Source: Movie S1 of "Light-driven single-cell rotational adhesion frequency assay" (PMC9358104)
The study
The authors develop a label-free optical assay for measuring how single cells adhere to a ligand-coated surface under shear. Two focused laser beams act on a chosen cell in a microfluidic chamber: a 785 nm beam applies optical force, and a 532 nm beam heats a light-absorbing gold-film substrate to create a local temperature gradient.

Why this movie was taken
It is the basic demonstration of the optical manipulation, before adhesion is measured. It shows one Saccharomyces cerevisiae cell above the substrate, imaged by transmitted light with a ×100 oil objective and a colour camera; there is no fluorescent label. Single panel. The small yellow spot probably marks the laser position, but the paper does not say so. Words printed at the top name the stage of the manipulation. The clock at lower left appears to read seconds:milliseconds, from 00:007 to 08:908. Scale bar 5 µm. Whether the substrate carries ligand here is not stated.

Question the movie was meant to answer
How do the position and orientation of the cell change over time relative to the laser spot?

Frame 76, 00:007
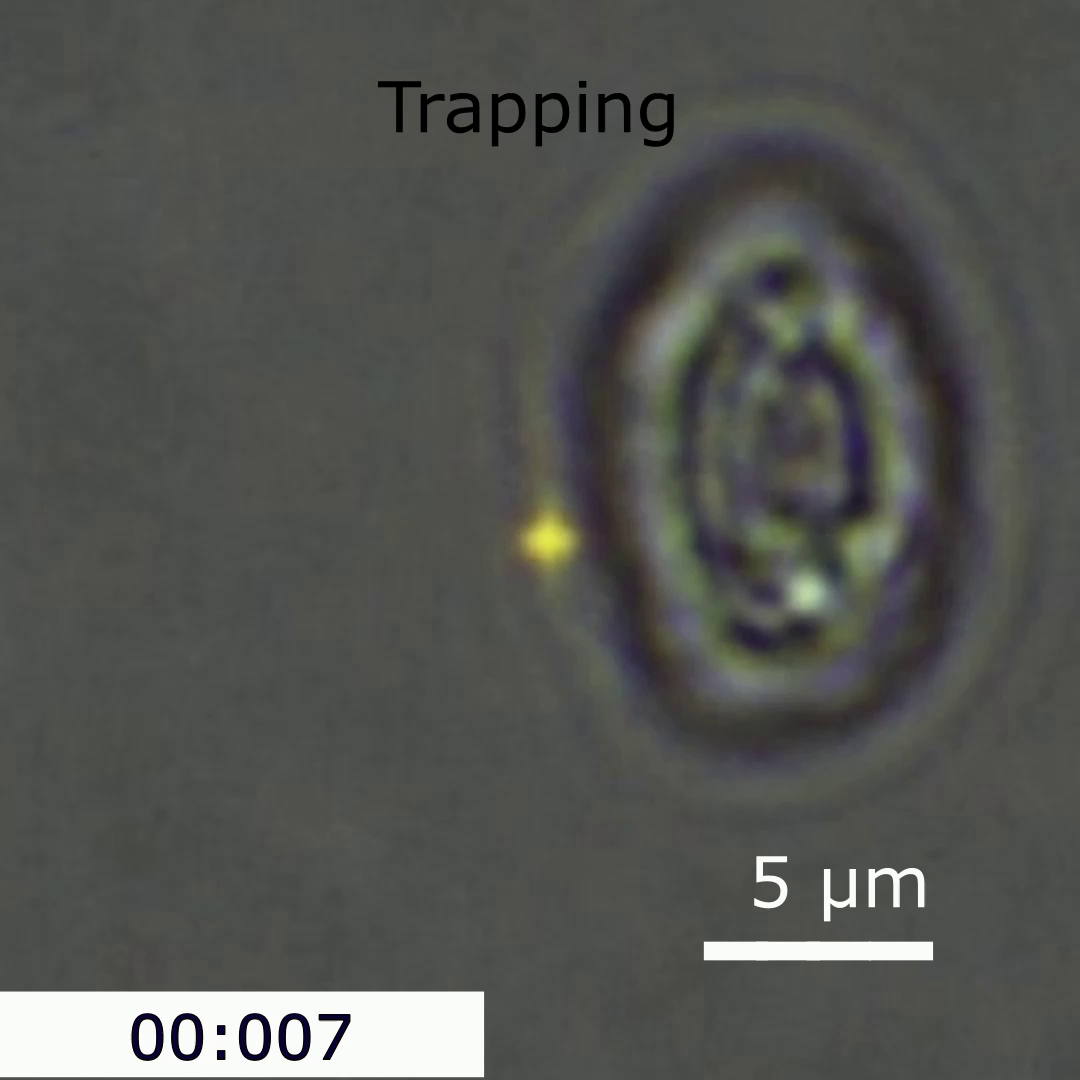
The subject is a single budding yeast cell, which cannot swim, so any directed movement must come from outside forces. Its stiff wall, a glucan and chitin mesh coated with mannoproteins, holds its ovoid shape and is the surface that meets the chamber; in other work, wall proteins such as flocculins mediate yeast adhesion. Because the cell is optically denser than water, focused 785 nm light should draw it toward the beam and can turn an elongated body. Heating of the gold film by the 532 nm beam adds a temperature gradient, which can move the cell by thermophoresis or by fluid flow along surfaces. The movie tests whether these effects together can position and orient the cell, a prerequisite for shearing it against a ligand.

At the start, under the "Trapping" label, the cell is not centred on the presumed laser spot, which lies just outside one long flank, about 5 µm from the cell's centre. The cell is clearly elongated, so rotation will be readable, and I see no distinct bud. The dark inner contours are probably vacuole and other organelles, and the bright granule may be a lipid droplet; defocus broadens the outline, making true size uncertain. One frame cannot show whether the cell is already moving or is loosely attached.

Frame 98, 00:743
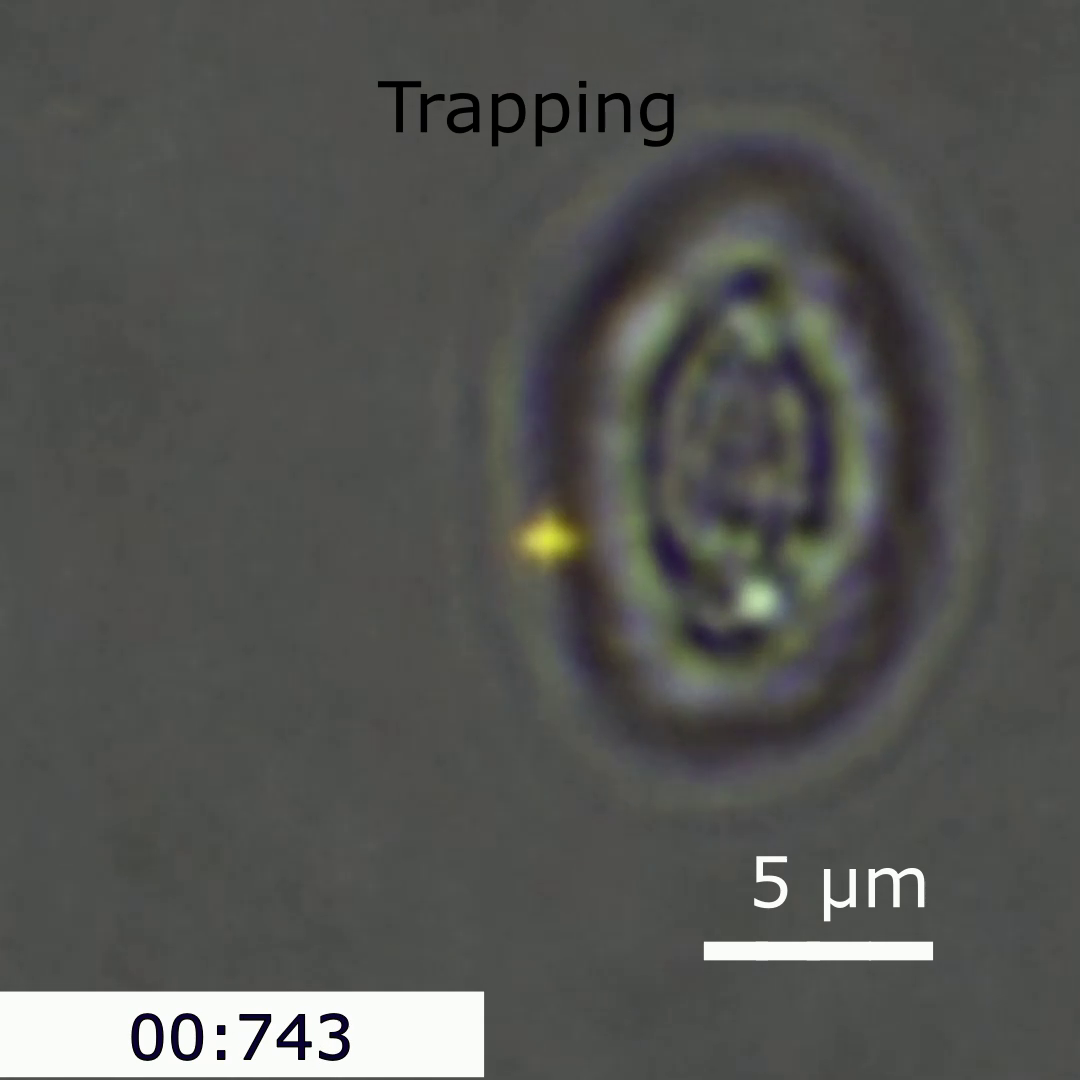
The yeast cell is being drawn toward the laser, so no firm wall-to-substrate bond is holding it. Its body moves about 0.8 µm and closes from 5.2 to 4.5 µm from the presumed laser spot, which now overlaps the blurred outer rim. It travels in bursts: it creeps for the first quarter second, covers about 0.4 µm by 0.5 s, almost stops until 0.7 s, then moves again, averaging about 1 µm/s. A net shift this large is two to three times the Brownian jitter I would expect of a cell this size, but the halting steps suggest a weak pull with random motion added.

What pulls at this range is uncertain. A tight optical gradient acts only near its focus. Heated gold can drive thermophoresis or surface flow over several micrometres, but in a review of a matching two-beam design, the 785 nm gradient force does the trapping and 532 nm heating is added later for rotation (PMC9882580). Weak chamber flow, or a stage shift carrying the cell to the beam, could also contribute.

The cell also rocks by a few degrees. The end carrying the bright granule, nearer the laser, finishes about 0.5 µm ahead of the other end, a net tilt near 4°. The organelle contours hardly change, so there is little roll so far.

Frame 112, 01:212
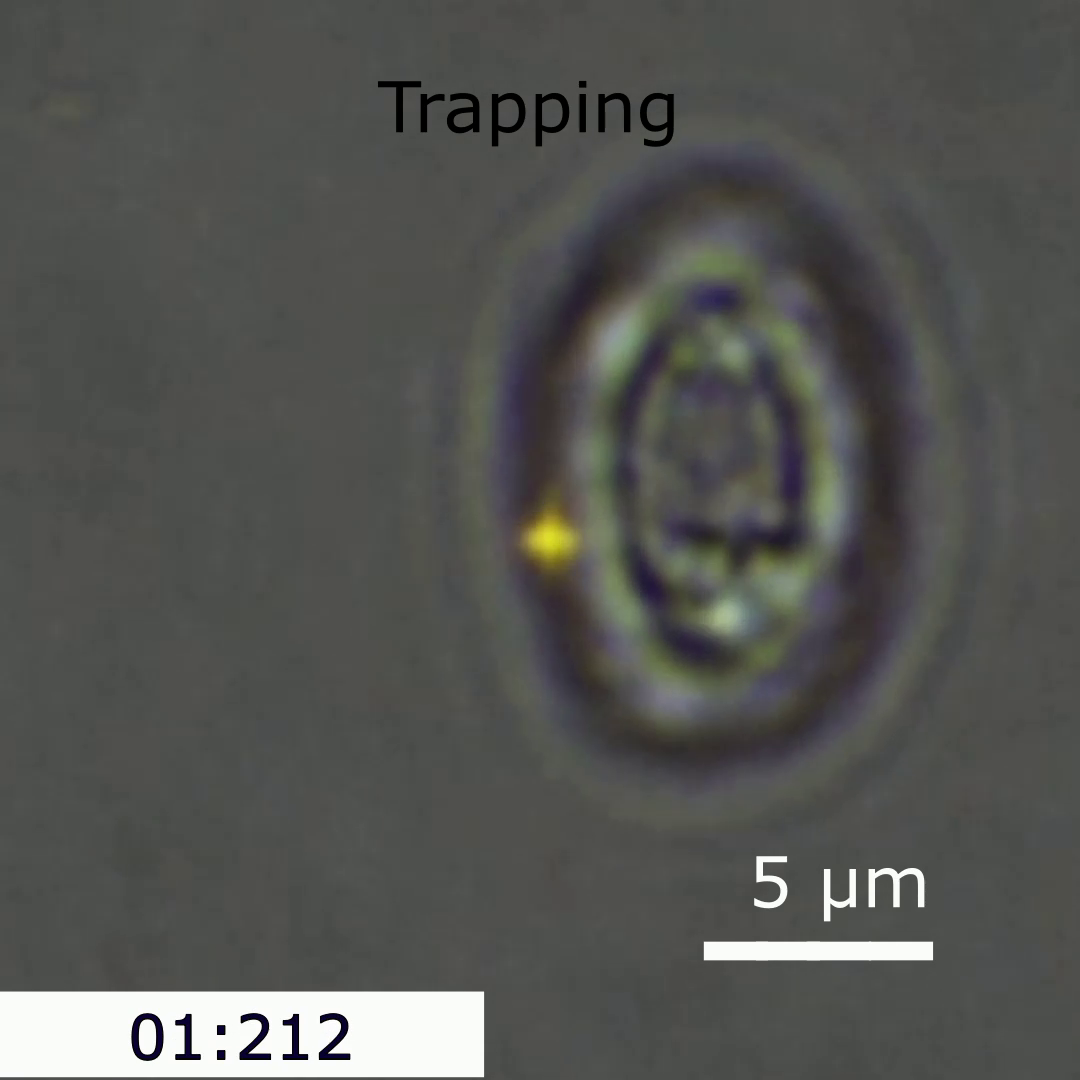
The yeast cell keeps gliding toward the presumed laser spot, about 0.65 µm in 0.47 s, so the net pull balances viscous drag at roughly 1.4 µm/s. For a cell this size in water, that implies only about 0.1 pN, or a few times more close to the surface. A single firm adhesin bond typically withstands tens of piconewtons, so even one taut tether could have stopped it.

The cell's path points almost straight at the spot, which favours a laser-centred pull over chamber flow, but a stage shift aimed to bring the cell to the beam would look the same. Its centre remains nearly 4 µm away, so only the near rim can be meeting the edge of the beam.

The two ends now advance about equally and the long axis barely turns; the rotation I noted earlier has not continued and may have been only a wobble. The granule dims while a dark boundary beside it, perhaps the vacuole edge, sharpens. This probably reflects a small roll or change in height.

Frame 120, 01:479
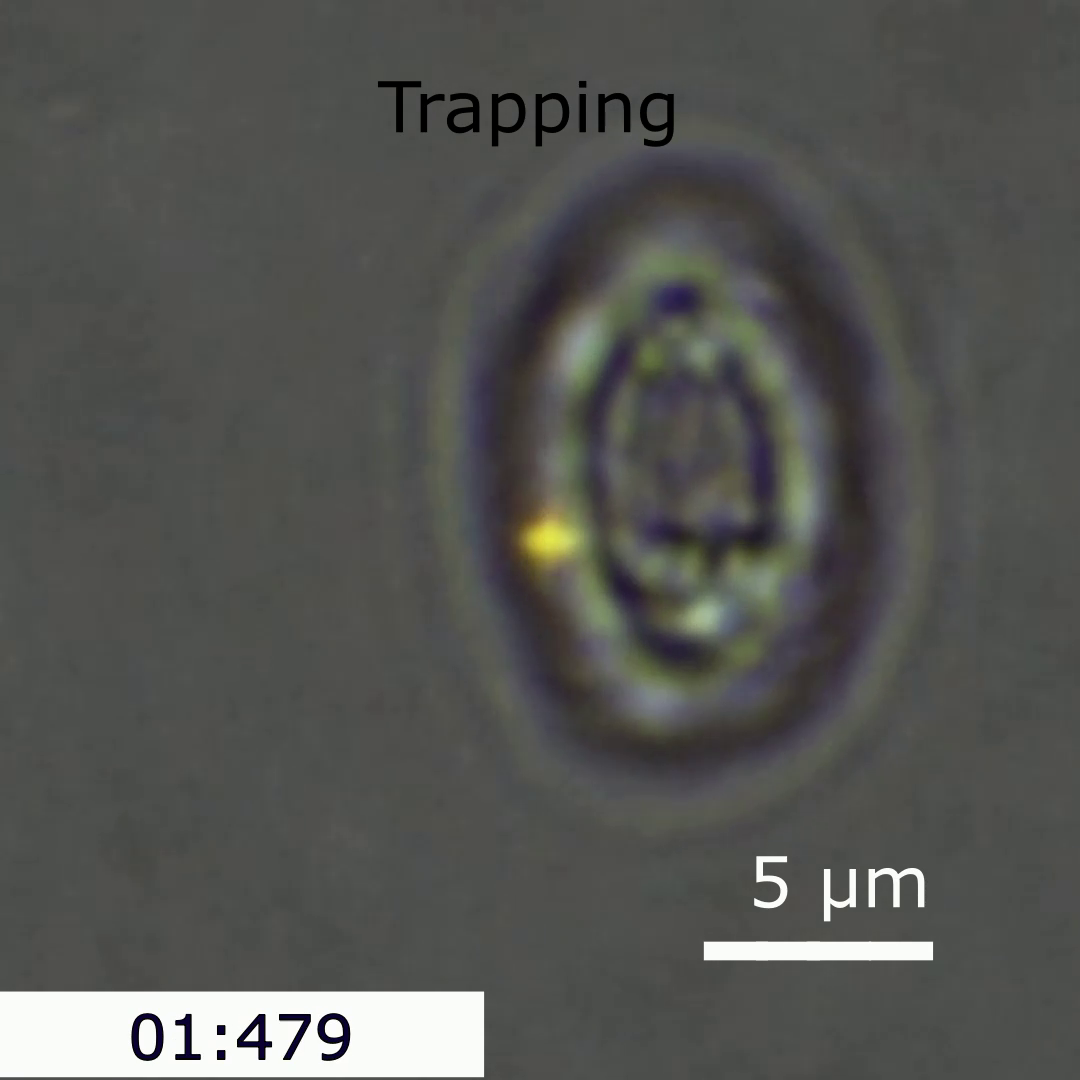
The yeast cell is now moving faster toward the presumed laser spot: its body advances about 0.65 µm in 0.27 s, near 2.4 µm/s, with about two-thirds of the gain in the first half of the interval. Drag scales with speed, so the mean net force has probably risen by more than half, still only a few tenths of a piconewton at most. The spot is now well inside the blurred rim, so the optical gradient force may be starting to act on the cell. A stage shift or heat-driven flow remains possible.

The cell's path is almost purely sideways, although the spot lies toward the granule end, so my earlier argument from a path aimed straight at the laser is weakened. The far end also leads, about 0.8 µm against 0.5 µm, tilting the axis by about 3°. That reverses most of the earlier turn, which fits a freely wobbling cell better than laser-driven alignment. The cell's centre remains about 3 µm from the spot.

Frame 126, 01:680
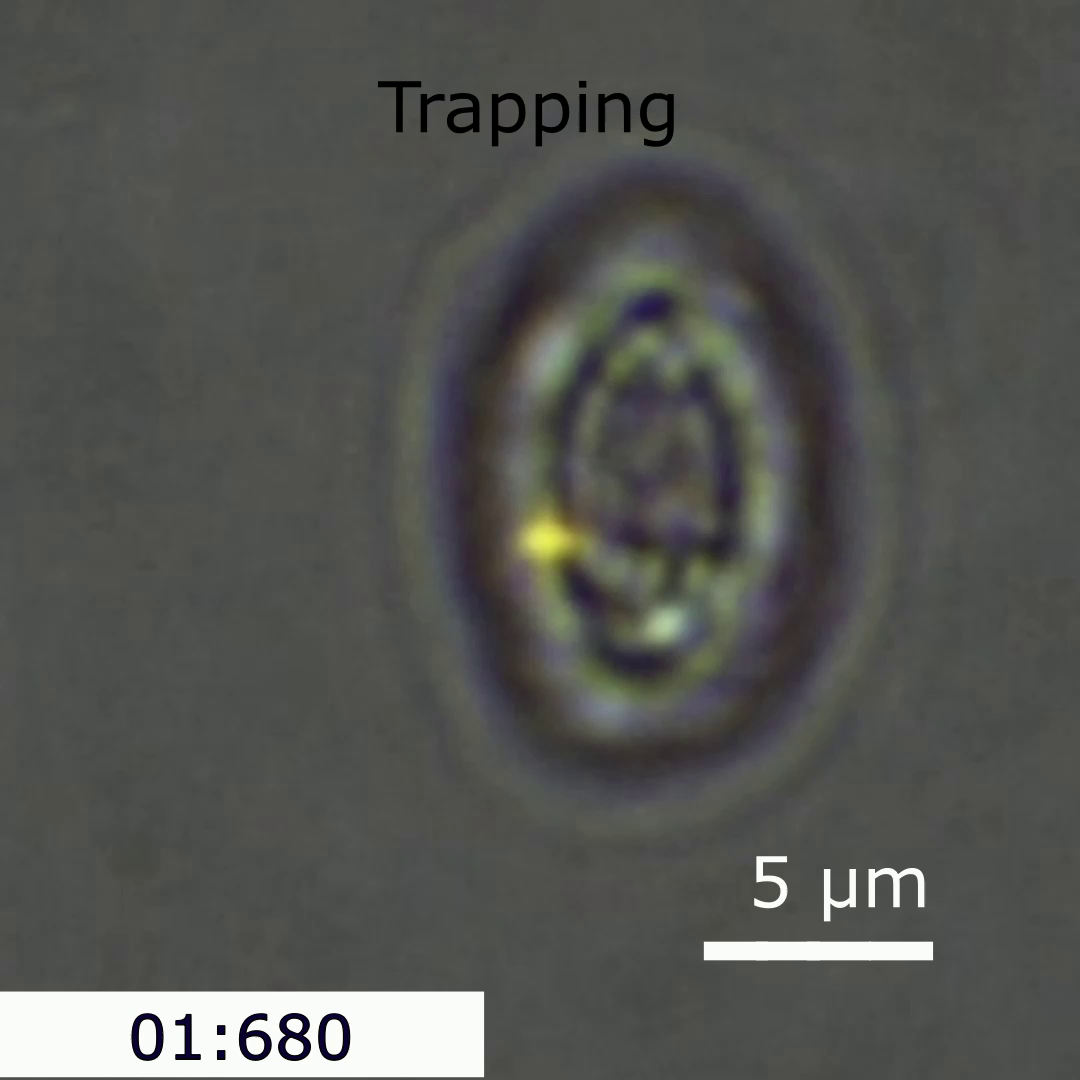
The yeast cell is accelerating into the trap, probably because its near flank has now entered the focused beam. The body covers about 0.8 µm in 0.2 s, roughly 4 µm/s against 2.4 µm/s before, starting slowly and moving fastest in the later part. Against viscous drag, that still needs only a few tenths of a piconewton, perhaps more near the surface.

The presumed laser spot now meets the edge of the sharp inner contour, where the gradient force should act on the dense cell body. This strengthens the case for an optical contribution, although steeper heating near the spot could also accelerate the cell.

The granule end, nearer the spot, leads again, about 0.9 µm against 0.6 µm, and the path bends slightly toward the spot. An off-centre pull would do this, but a turn of 2–3° is still within the earlier wobble. The granule brightens, probably through a slight roll or height change. The cell's centre remains about 2.5 µm away.

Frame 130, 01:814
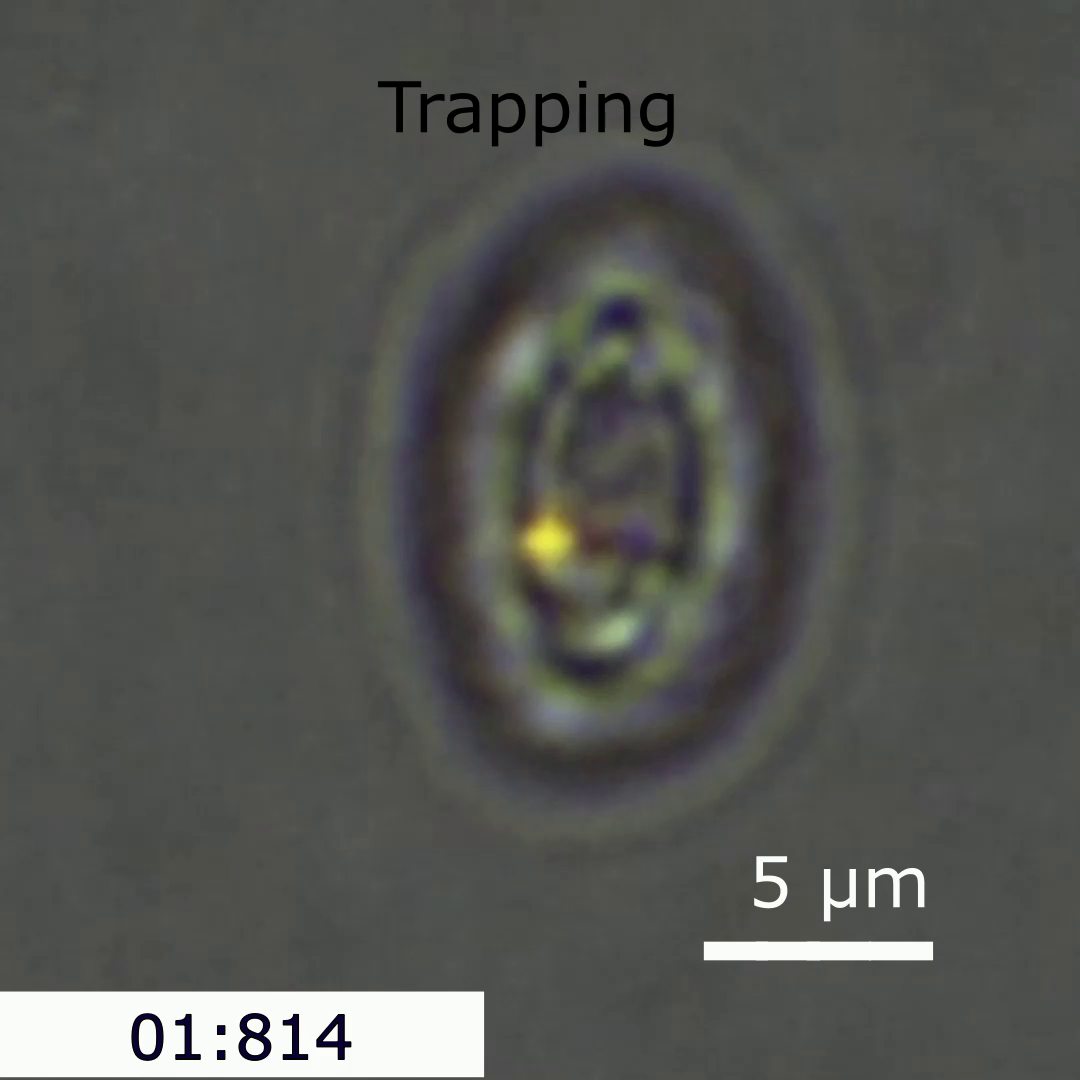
The yeast cell is still accelerating into the trap and is starting to turn, as expected if the beam now pulls on the cell body nearer one end than the other. The cell's centre moves about 0.75 µm in 0.13 s, near 6 µm/s against 4 µm/s before, and lies less than 2 µm from the presumed laser spot. That spot now falls just inside the sharp inner contour. Viscous drag at this speed is about 0.3 pN, or more close to the surface. Acceleration as the beam overlaps the body favours a growing optical contribution, but does not rule out stronger local heating.

Both ends first advance about equally; then the granule end jumps ahead, giving roughly 1 µm against 0.7 µm overall and another turn of about 3°. Two successive turns in the same direction make an off-centre torque more plausible than my earlier wobble reading. The granule stretches into a crescent and nearby dark boundaries fade, probably because the cell is rolling or tipping in height rather than moving its organelles.

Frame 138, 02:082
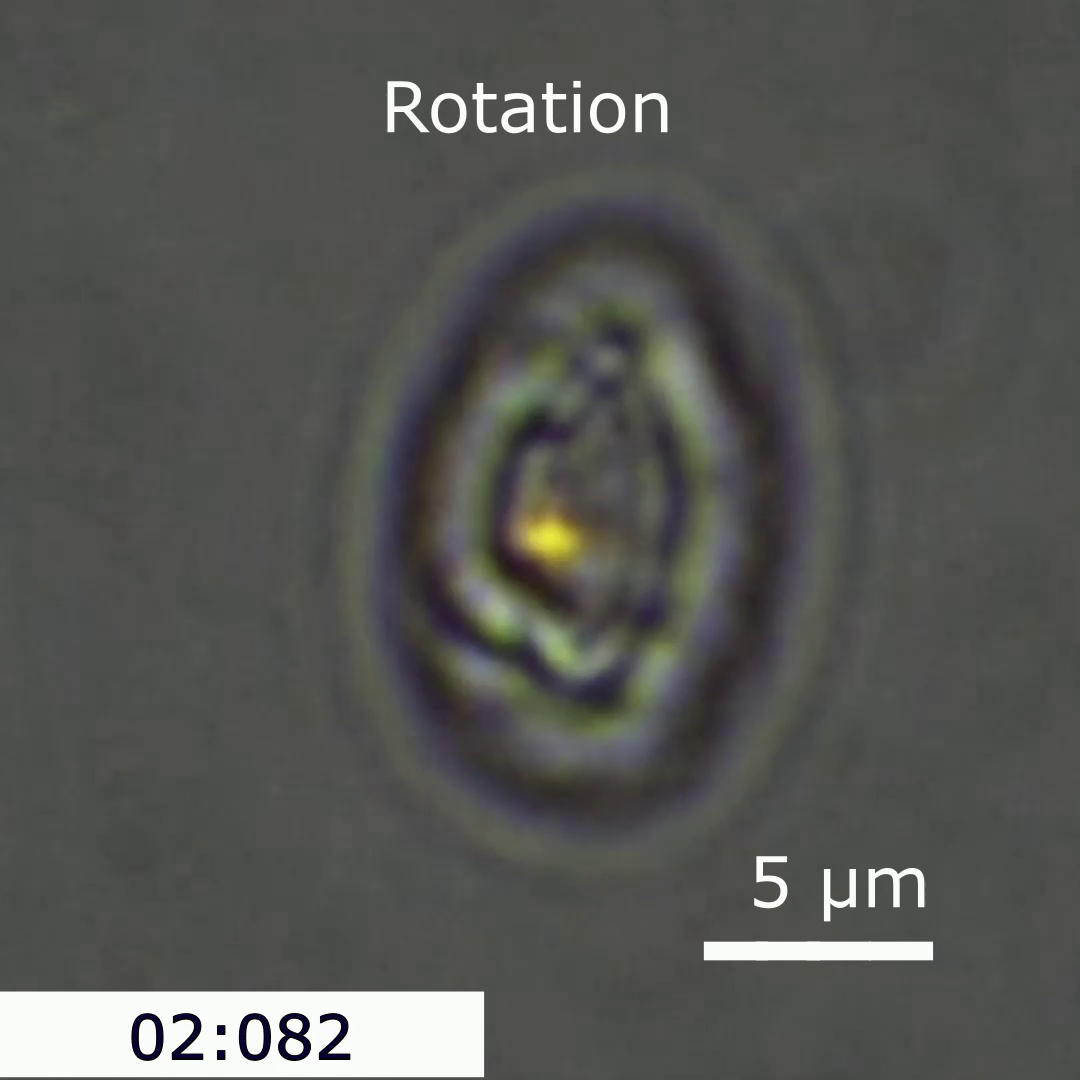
The yeast cell reaches the trap and begins to roll out of the image plane. Its centre advances about 0.85 µm in 0.27 s, first sideways and then along its long axis, and ends about 1 µm from the presumed laser spot. It slows from about 6 to under 3 µm/s, as expected if the net pull weakens near equilibrium.

The inner contours, which had stayed almost the same while the cell was drawn in, start to change by about 1.9 s, just before the printed label changes to "Rotation" at about 2.0 s. The granule's crescent breaks up and an oblique dark boundary swings beside the spot toward the near flank within about 0.1 s. Transport of this many organelles together would be implausibly fast, so the whole cell is probably rolling. In a review of a matching design, adding the 532 nm beam drives thermo-osmotic flow along the heated gold and turns the trapped cell at about 1 Hz (PMC9882580). This onset fits that step, though the frames do not show when either beam is on. The boundary may be a vacuole edge or wall fold.

The outline keeps its length, which favours a roll over tipping. The in-plane turn grows by about 5°, then reverses, weakening my earlier case for a sustained in-plane torque.

